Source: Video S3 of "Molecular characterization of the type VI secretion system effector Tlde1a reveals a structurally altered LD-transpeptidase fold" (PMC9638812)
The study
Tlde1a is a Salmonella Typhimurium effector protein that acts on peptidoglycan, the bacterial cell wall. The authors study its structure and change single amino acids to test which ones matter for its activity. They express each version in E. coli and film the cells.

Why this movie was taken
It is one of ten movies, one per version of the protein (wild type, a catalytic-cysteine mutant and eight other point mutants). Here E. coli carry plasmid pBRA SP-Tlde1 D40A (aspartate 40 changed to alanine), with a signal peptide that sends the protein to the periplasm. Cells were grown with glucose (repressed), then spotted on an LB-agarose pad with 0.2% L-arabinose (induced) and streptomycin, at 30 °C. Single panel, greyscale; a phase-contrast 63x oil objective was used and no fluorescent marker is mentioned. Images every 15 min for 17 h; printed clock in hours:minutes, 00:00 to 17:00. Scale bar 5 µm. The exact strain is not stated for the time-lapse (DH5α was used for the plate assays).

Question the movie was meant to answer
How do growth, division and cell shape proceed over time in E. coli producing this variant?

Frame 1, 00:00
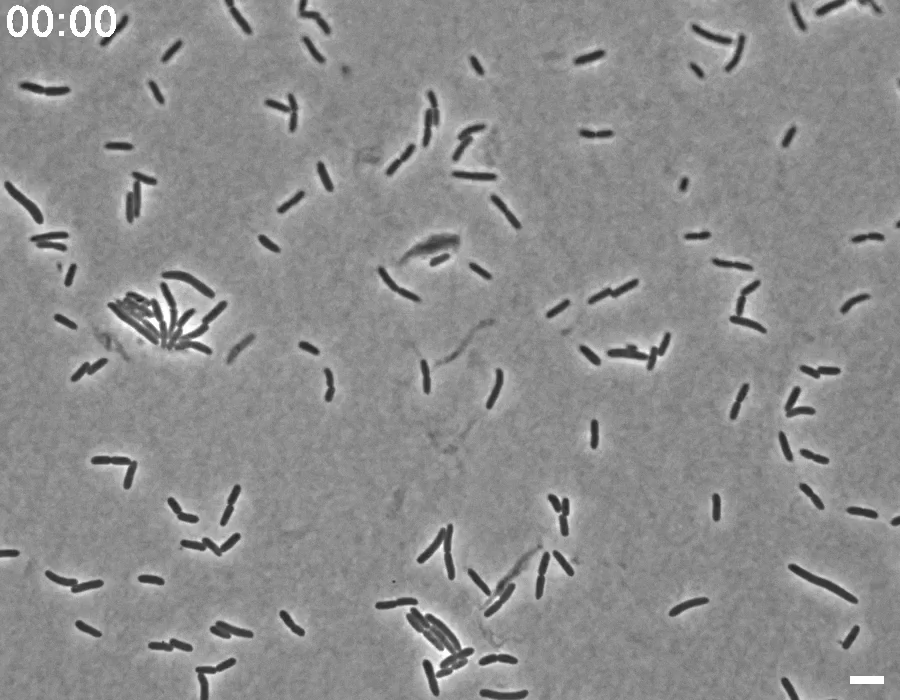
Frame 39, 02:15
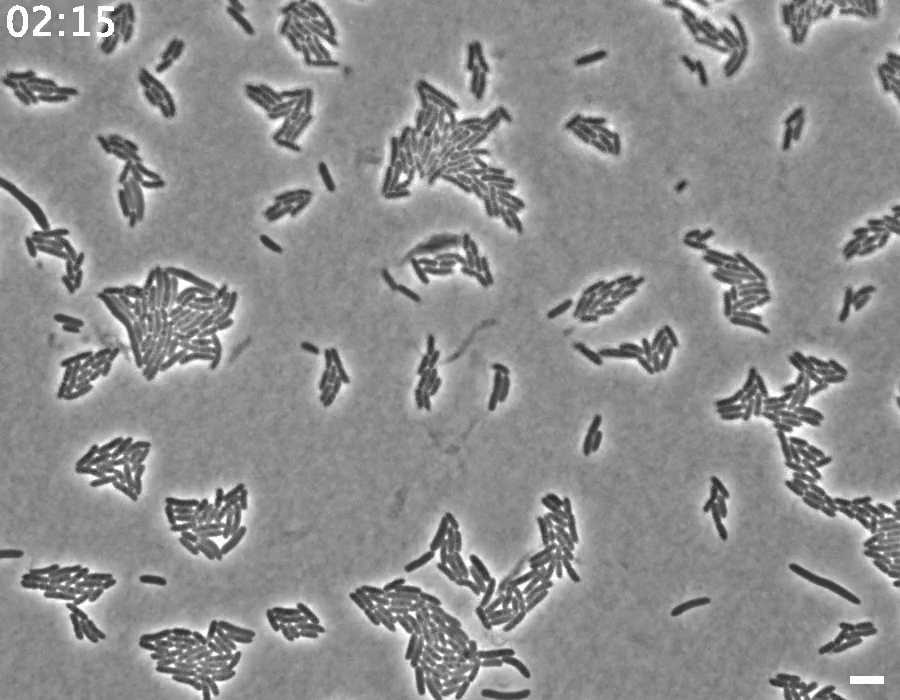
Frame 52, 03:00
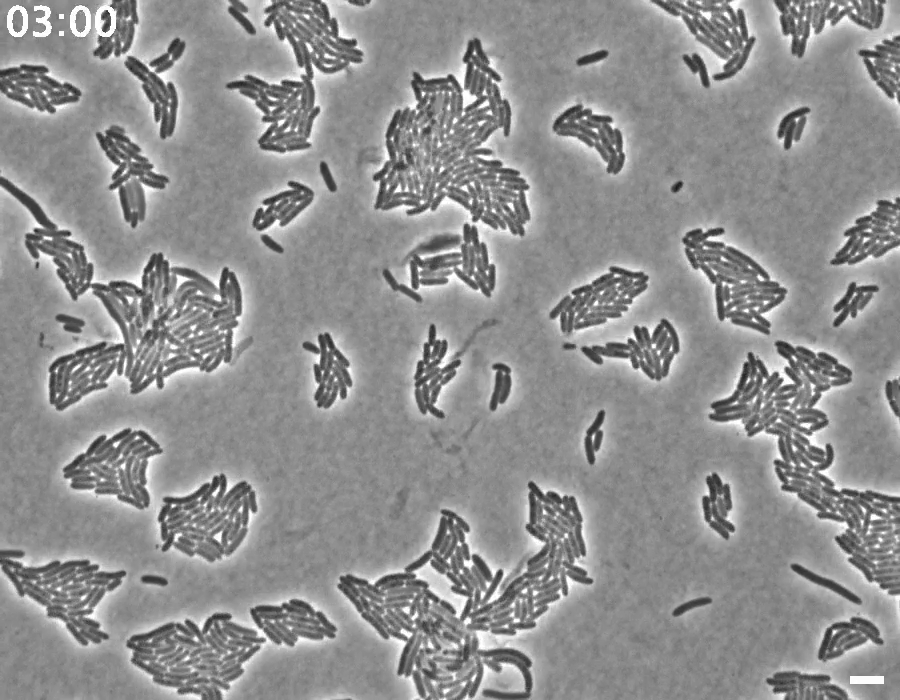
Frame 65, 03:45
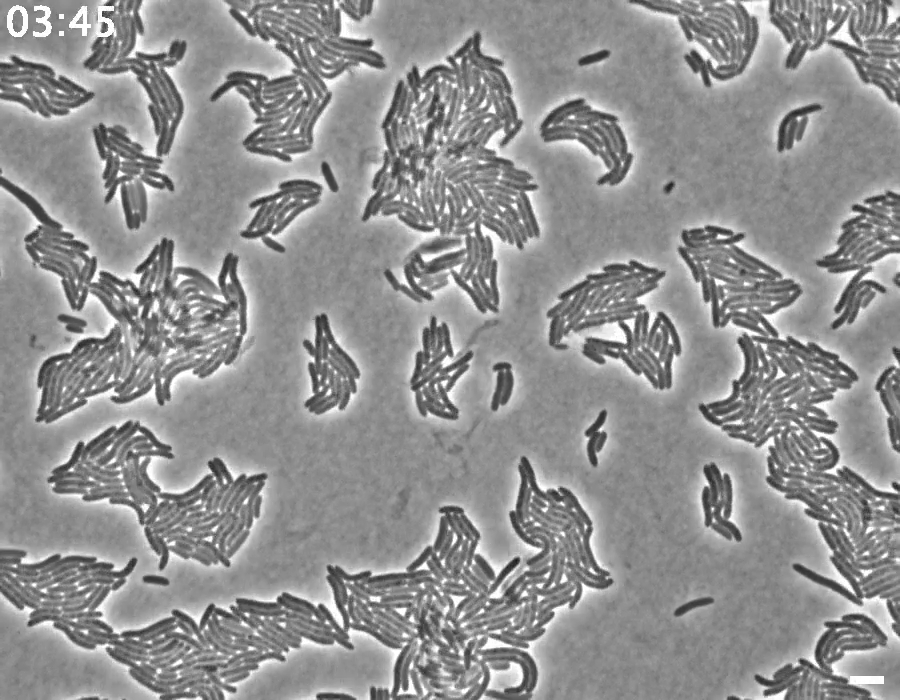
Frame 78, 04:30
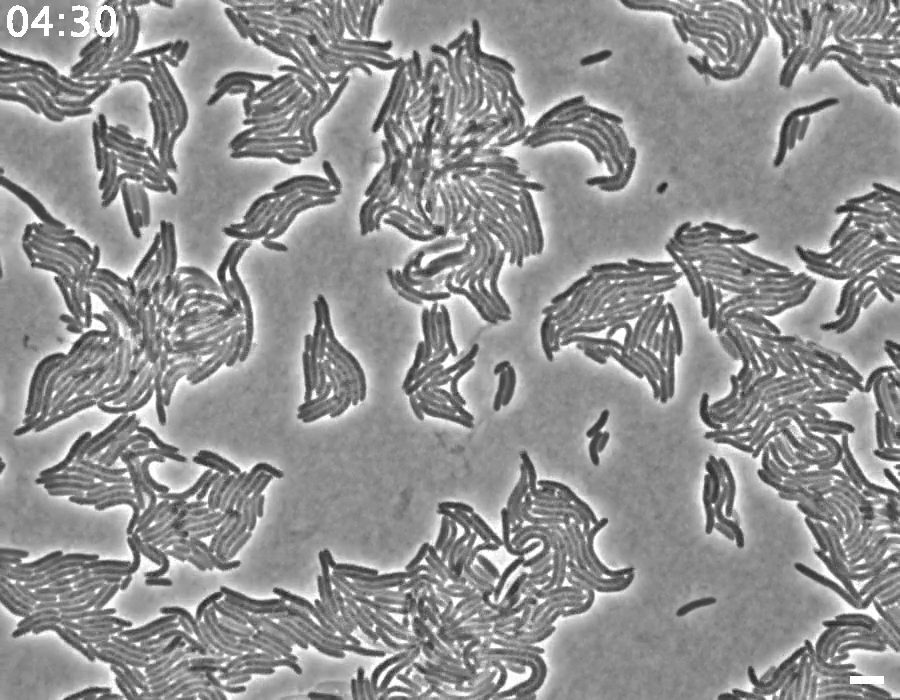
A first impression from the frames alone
Three adjacent founder cells give three different lineage fates. Three rods a few cell lengths apart at 00:00 meet the same pad and inducer. One divides about once, stalls by roughly 02:15 as a hooked pair and stays phase-dark to 17:00. One makes a cluster that is almost entirely ghosts by 08:00. One makes a colony that loses its outer rods but keeps dense, thick survivors to the end. Fate therefore seems to cluster by lineage, which chance lysis alone would not predict. Inherited differences in plasmid copy number, expression onset or effector dose are a plausible inference. Three lineages cannot exclude coincidence.

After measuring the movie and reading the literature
Three neighbouring cells' fates look like chance
Three neighbouring bacteria do end differently, but founders that stop early are also found where the toxin variant is inactive, and death among the growing families was not shown to follow ancestry.

The first reader saw three neighbouring founders end differently and suggested that fate under Tlde1a D40A runs in lineages. The decisive test, lysis times of sisters, cousins and strangers, could not be run, because cells in dense colonies could not be segmented. What follows uses founder territories instead.

The three cells are real, and drift or repeated frames do not explain them. The description needs correcting. The hooked 'pair' is three cells by eye and vacuolates late, its dark area falling from 704 to 288 px. The V cluster keeps one dark rod. The triangular colony takes in a separate rod that never grew.

Is the stall caused by the toxin? It is at least not specific to it. Among founders still isolated at 3 h, less than threefold growth occurred in 18 of 45 with active effector (D40A, wild type) and 27 of 68 with three inert variants. Two of those 27 grew later. All founders give 41/135 against 50/147, p = 0.53, but a montage shows that some crowded ones are labelling errors. Stalled pairs and trios in C131A and G130Q look like the hooked group before they are overgrown. Why founders stall is untested; the pad contains streptomycin, so lack of resistance plasmid is one guess. The hooked cells' slight later growth and vacuolation leave room for an added effector effect.

Among growing founders, is lysis shared by family? Intraclass correlation is 0.04-0.09 in D40A and 0.06-0.15 in wild type, with no consistent within-founder likeness at matched distance. In merged colonies, 6 of 8 tests cannot tell true founder territories from random contiguous ones; two give p = 0.01 without repeating at other times. The test usually detects an injected founder effect of half a standard deviation and often misses 0.3. The V is lowest of 42 lineages at 8 h (0.16, mean 0.45). Alone that has P = 0.017-0.063; as the lowest of 42 it is expected with P = 0.77-0.99, in a rough model that assumes cell size and over-predicts spread.

So the three fates fit one founder from a stalled class also seen without active effector, and two families from a broad lysis distribution. Lineage inheritance is not shown, and a weak form is not excluded.

The paper reports that D40A cells swell and lyse and plots length at 4.5 h; the text, Figure 5 and supplement passages I read do not analyse lineages or stalled founders. Reduced plasmid copy number protects survivors of another arabinose-driven toxin, and arrest can lag plasmid loss. Neither copy number nor dose was measured here.

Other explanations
Inherited plasmid copy number, expression onset or dose sets lysis time (about 15% as a real but weak effect; under 5% as the main cause). For: V lyses mostly between 5.5 and 7.5 h; 2 of 8 tests at p = 0.01. Against: low ICC and no consistent within-founder likeness at matched distance, no overdispersion in 42 D40A or 40 WT lineages, a surviving rod in the V and mixed fates in the triangle. Cause unmeasured.

Local contact or mechanics drives lysis (about 10% as a contributor). For: patches 8-17 px apart are more alike (same-founder semivariance 0.64-0.84). Against: that is near one cell width, so it may be the same cell.

Hooked stall caused by the effector (about 15%). For: slight later growth and late vacuolation. A WT stalled group (21) also shows vacuole-like clearing late. Against: isolated stalled founders 18/45 active and 27/68 inert.

Drift or file artefact (under 3%): excluded by a check. Mixed founders: true of the triangular colony through rod 54.

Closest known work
PMC9638812 (source, opened): nearest. Same movies; reports swelling and lysis of D40A as a population, no lineage analysis. What is left beyond it is a negative check and a count of stalled founders in five movies; no new biology.

PMC11237751 (opened, passages): survivors of arabinose-induced plasmid-borne ParE have reduced plasmid copy number. Same: arabinose-driven toxin, unequal survival. Differs: gyrase toxin, culture survivors, copy number measured; here it is not.

PMC10899753 (opened, passages): single-cell time-lapse of plasmid loss; after losing a ccd plasmid cells divide normally about 2 h, then plateau. Same: delayed arrest. Differs: toxin-antitoxin decay, not streptomycin.

PMC6624276 and PMC7932692 (abstracts only, not opened): pre-treatment expression and death time; non-genetic inheritance between sisters. They make a lineage effect plausible in general.

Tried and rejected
First labels included debris, so a darkness filter was added. S128A tracking failed from field drift (26 of 29 scored non-growing, visibly wrong) and is excluded. A montage of every partial-growth founder in D40A, C131A and WT showed that several crowded ones are label errors, not stalls (for example D40A 16, 44, 88; C131A 71, 79; WT 15), so the all-founder counts are inflated; the isolated ones do look like small, slow or stopped groups at 4.5 h, apart from C131A 54, which is overgrown by then. Two isolated G130Q founders counted under threefold (10 and 24) kept growing to 6.5-7.9x by 4.5 h, so the inert total is at most 25/68 true stalls. Isolated sets also over-represent slow growers, since fast growers touch neighbours. W93A and G130Q were not montaged. Width estimates were rejected because touching cells merge. Colony size did not predict survival (Spearman -0.11, p = 0.48). Swollen survivors spread over ghosts and blur late patch states. A folder I had not opened (other8) was listed and not used.

